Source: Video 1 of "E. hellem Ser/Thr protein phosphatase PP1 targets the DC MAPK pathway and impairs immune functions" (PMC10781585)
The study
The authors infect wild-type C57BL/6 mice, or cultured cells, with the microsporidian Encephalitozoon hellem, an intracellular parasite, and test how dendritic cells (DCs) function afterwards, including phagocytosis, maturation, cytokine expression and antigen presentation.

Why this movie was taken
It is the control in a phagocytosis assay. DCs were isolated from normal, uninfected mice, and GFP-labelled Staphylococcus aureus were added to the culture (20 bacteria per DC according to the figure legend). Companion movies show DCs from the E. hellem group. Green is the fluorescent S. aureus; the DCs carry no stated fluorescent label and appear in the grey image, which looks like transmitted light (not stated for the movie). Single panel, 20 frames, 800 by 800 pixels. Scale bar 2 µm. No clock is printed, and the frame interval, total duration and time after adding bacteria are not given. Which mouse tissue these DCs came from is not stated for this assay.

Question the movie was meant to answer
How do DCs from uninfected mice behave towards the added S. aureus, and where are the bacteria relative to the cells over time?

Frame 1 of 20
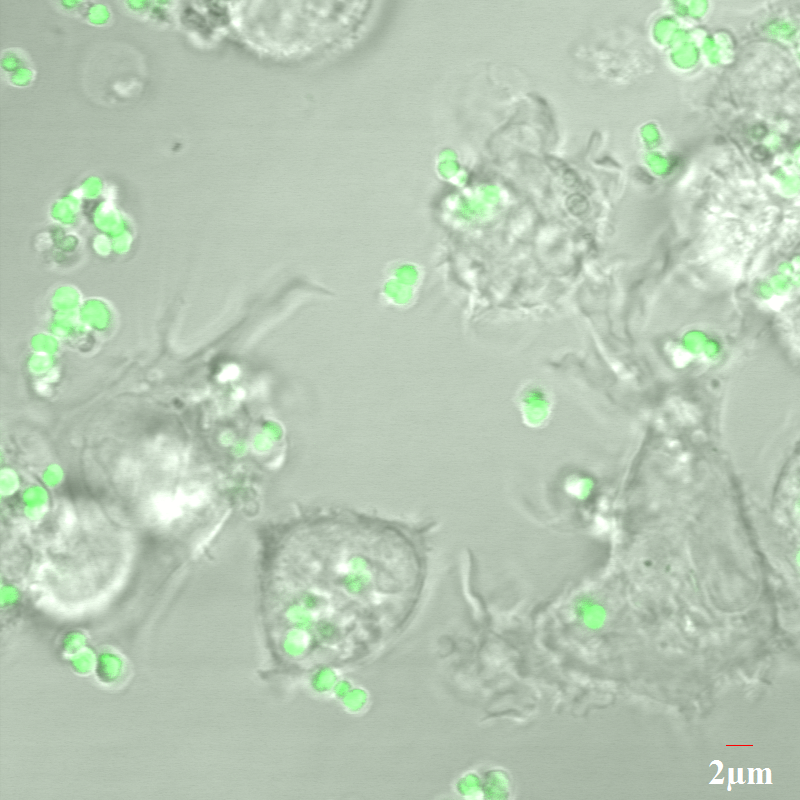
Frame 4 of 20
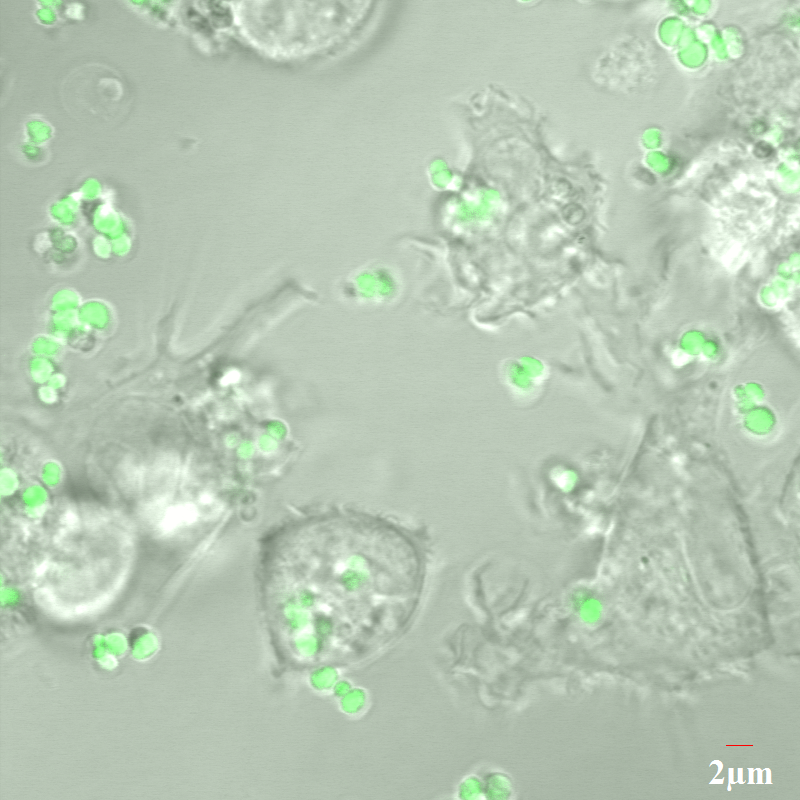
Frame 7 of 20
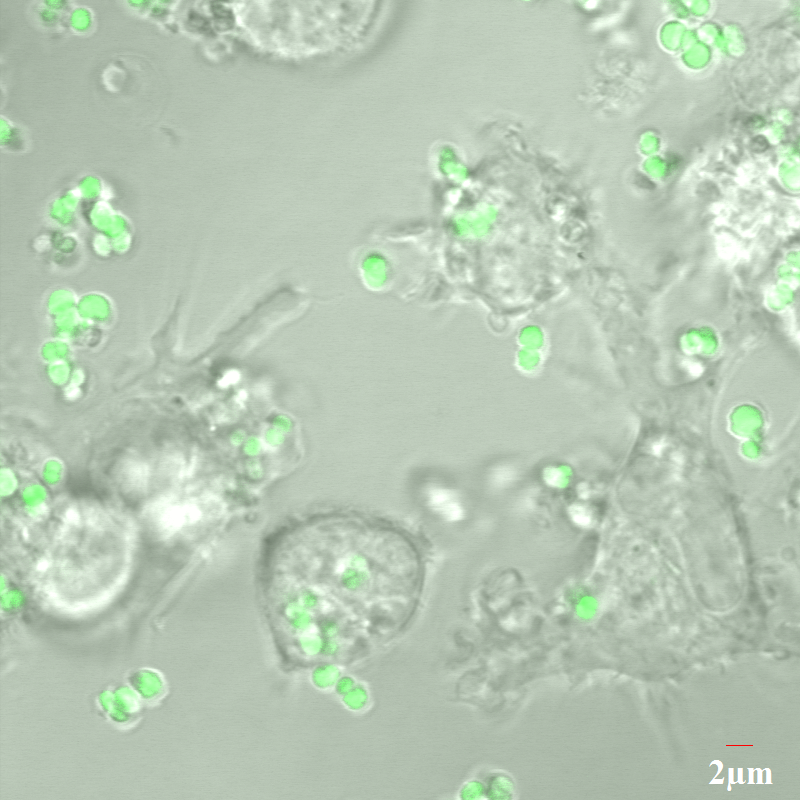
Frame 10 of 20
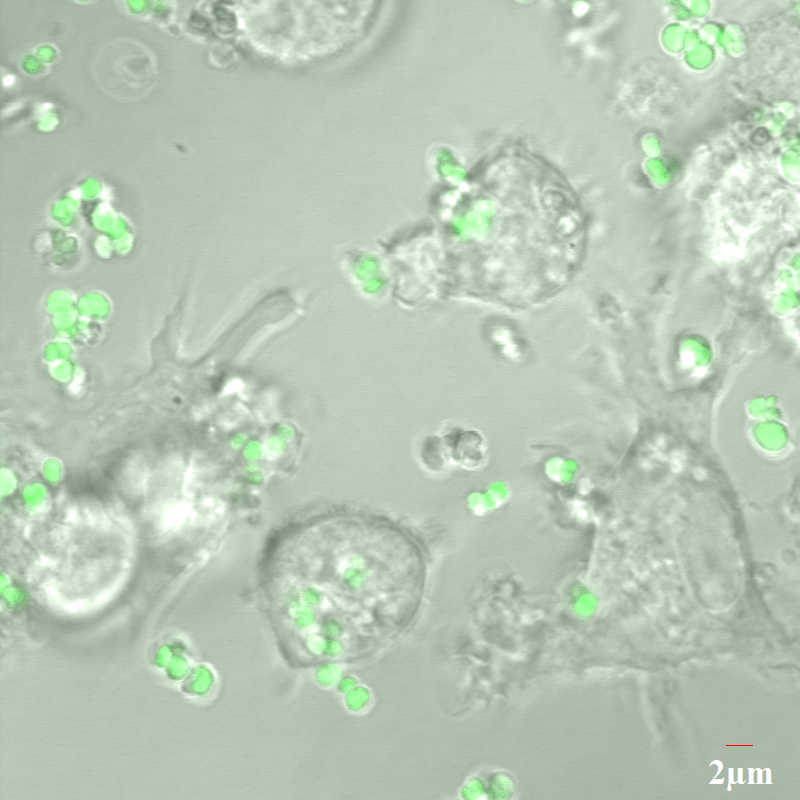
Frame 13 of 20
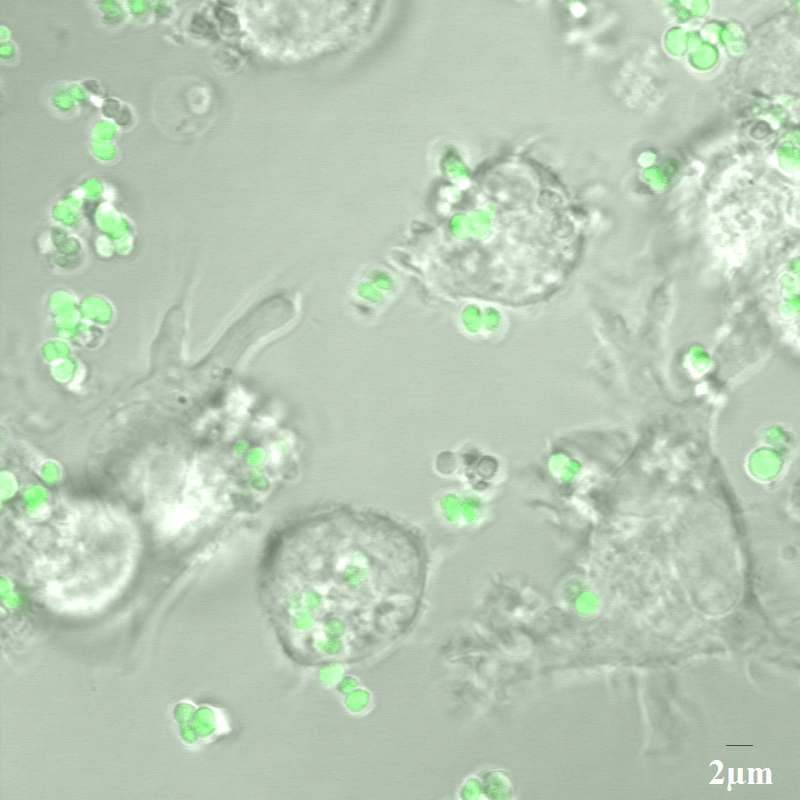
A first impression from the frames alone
The cluster the ruffled DC appeared to release never leaves: it turns but stays within about 2-3 µm, and is steadiest after the cell lets go. Seen: the cluster changes orientation from frame to frame, yet its centre stays in a patch about 2-3 µm wide for all 20 frames. From frames 13 to 20, after the flap has gone, it moves only about half a micrometre. The free cluster below the compact DC wanders more than 10 µm in the same time. Inference: the cluster is probably held by a flexible link, such as sticky surface material, a thin retraction fibre or a membrane thread too fine to see. The frame 10-13 episode may then be a DC failing to pull an anchored target free, rather than receptors failing to engage. This weakens the earlier reading that the cluster was freely drifting. A second turning pair beside the bright rounded DC is similarly confined.

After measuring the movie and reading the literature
Touched bacterial clump jiggles in place, then stills
In one movie, one small clump of bacteria that an immune cell touched and left jiggled within a patch about 3 micrometres wide and then nearly stopped, which suggests, but does not prove, a loose attachment to the dish.

The tests that would settle the mechanism (flow pulse, membrane dye, interference reflection, passivated glass) cannot be run on this file, and no frame interval is given. What follows concerns one cluster of Staphylococcus aureus beside one control dendritic cell (DC).

The observation holds. With drift below one pixel, the cluster stays within 2.8 by 2.1 µm for 20 frames; only 0.4% of random walks built from its own steps are as compact. Two wandering clusters, 2 of 2, are recognised as free by the same tracker, although one is lost in four frames. From frame 13 the radius of gyration is 0.22-0.25 µm in 6 of 6 segmentation settings, after 0.8-0.95 µm earlier. A dark coccus shows continued turning until frame 16 and little from 17 to 20. Flap remnants persist until about frame 16, so 'after the flap has gone' is too early.

Some measurements limit this. Only 2 of 12 tracked groups pass the confinement test. Frames 1-5 alone (p=0.16) and 13-20 alone (p=0.08) do not, and a wandering cluster shows similar step reversal in a short window. The frame-13 split was chosen after looking. A pivot near the centre would also arise in free rotation.

The best explanation, at about 60%, is a loose attachment to the dish that gains contacts. In Video 3 one group swings around a fixed coccus with no cell in contact, so such anchors occur. First-time settling (24%) and a membrane thread (13%) remain. In Video 2 a touched doublet is also confined, but keeps its orientation and does not still. The whole sequence repeats in 0 of 3 other movies.

Whether the DC failed to pull the cluster free is unresolved. It moved about 1.2 µm inward during contact in frames 7-9, then 1.6 µm outward, which fits pull and recoil. But a 2.0 µm inward step occurred before the close contact, so jitter explains it equally. The net outward shift is 1.2 µm with all early frames included, and needs no push.

Figure 2, which shows this assay, contains only stills, and the passages read do not mention attachment. The nearest paper opened reports confined, tethered motion of staphylococci on glass, with firming over minutes. What is left as new is one larger-amplitude case next to a phagocyte. That the touch caused the stilling is untested (1 of 2 touched clusters). The useful caution is modest: at least some bacteria outside cells in this assay are not floating freely.

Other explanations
1. Free or flap-caged motion, then first-time settling and sticking after about frame 12 (24%). For: frames 1-5 alone allow a free walk (p=0.16); the flap could confine frames 6-12; darker haloed look after frame 10. Against: 20-frame p=0.004. Cluster brightness as a height measure was ambiguous.
2. Membrane thread to the DC (13%). For: flap contact in frames 6-10, remnant nearby until about 16, and the inward-then-outward move in frames 7-10. Against: steadiest as the cell edge retreats; no thread seen; a V3 hinge without a cell.
3. Chance compactness of a free cluster (about 2%): 0.4% in a check, allowing for selection of this cluster by eye.
4. Tracking, drift or repeated frames (under 1%): checks.

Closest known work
Nearest: PMC5491521 (opened, passages): S. aureus and other cocci on glass show confined Brownian motion through multiple tethers, with adhesion firming within minutes. Same principle; differs in amplitude (17-25 nm for S. aureus, 250-300 nm in rare bacteria) and has no phagocyte.
PMC3791455 (opened, passages): macrophage filopodia cannot pull surface-bound E. coli off; a lamellipodium underneath does. Differs in cell, bacterium, firm binding and uptake.
PMC3716708 (opened, passages): macrophages clearing glass-adherent staphylococci over 2 h; counts, no single-target motion in the passages read.
PMC13028879 (opened, passages): S. aureus vibrating on glass under shear, no phagocyte.
PMC6750930 (opened, passages): macrophage protrusions leave membrane particles on the substrate; no bacteria in the passages read.
PMC3029235 (abstract only): neutrophils push out towards zymosan.
Left as new: one micrometre-scale, turning, loosely held cluster that stills after a DC's touch. That is an instance, not a new principle.

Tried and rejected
Rejected: chance free walk over 20 frames, drift, segmentation bias, repeated frames. Fixed pivot at the dark end coccus, as in V3 (rms 1.65 µm). Not found: a visible thread. Withdrawn: my 1.6 µm outward shift, which omitted frame 4, and my flat denial of pulling, which overlooked the inward move in frames 7-9. Inconclusive: height from brightness; a non-green cluster in Video 1, Rg 1.17 µm over 13 frames, autocorrelation -0.12. First V2 and V3 trackers locked on window edges and were redone; the V3 swing angle uses a restricted window and is approximate. All 40 calls are used, so no further test was run for this revision.

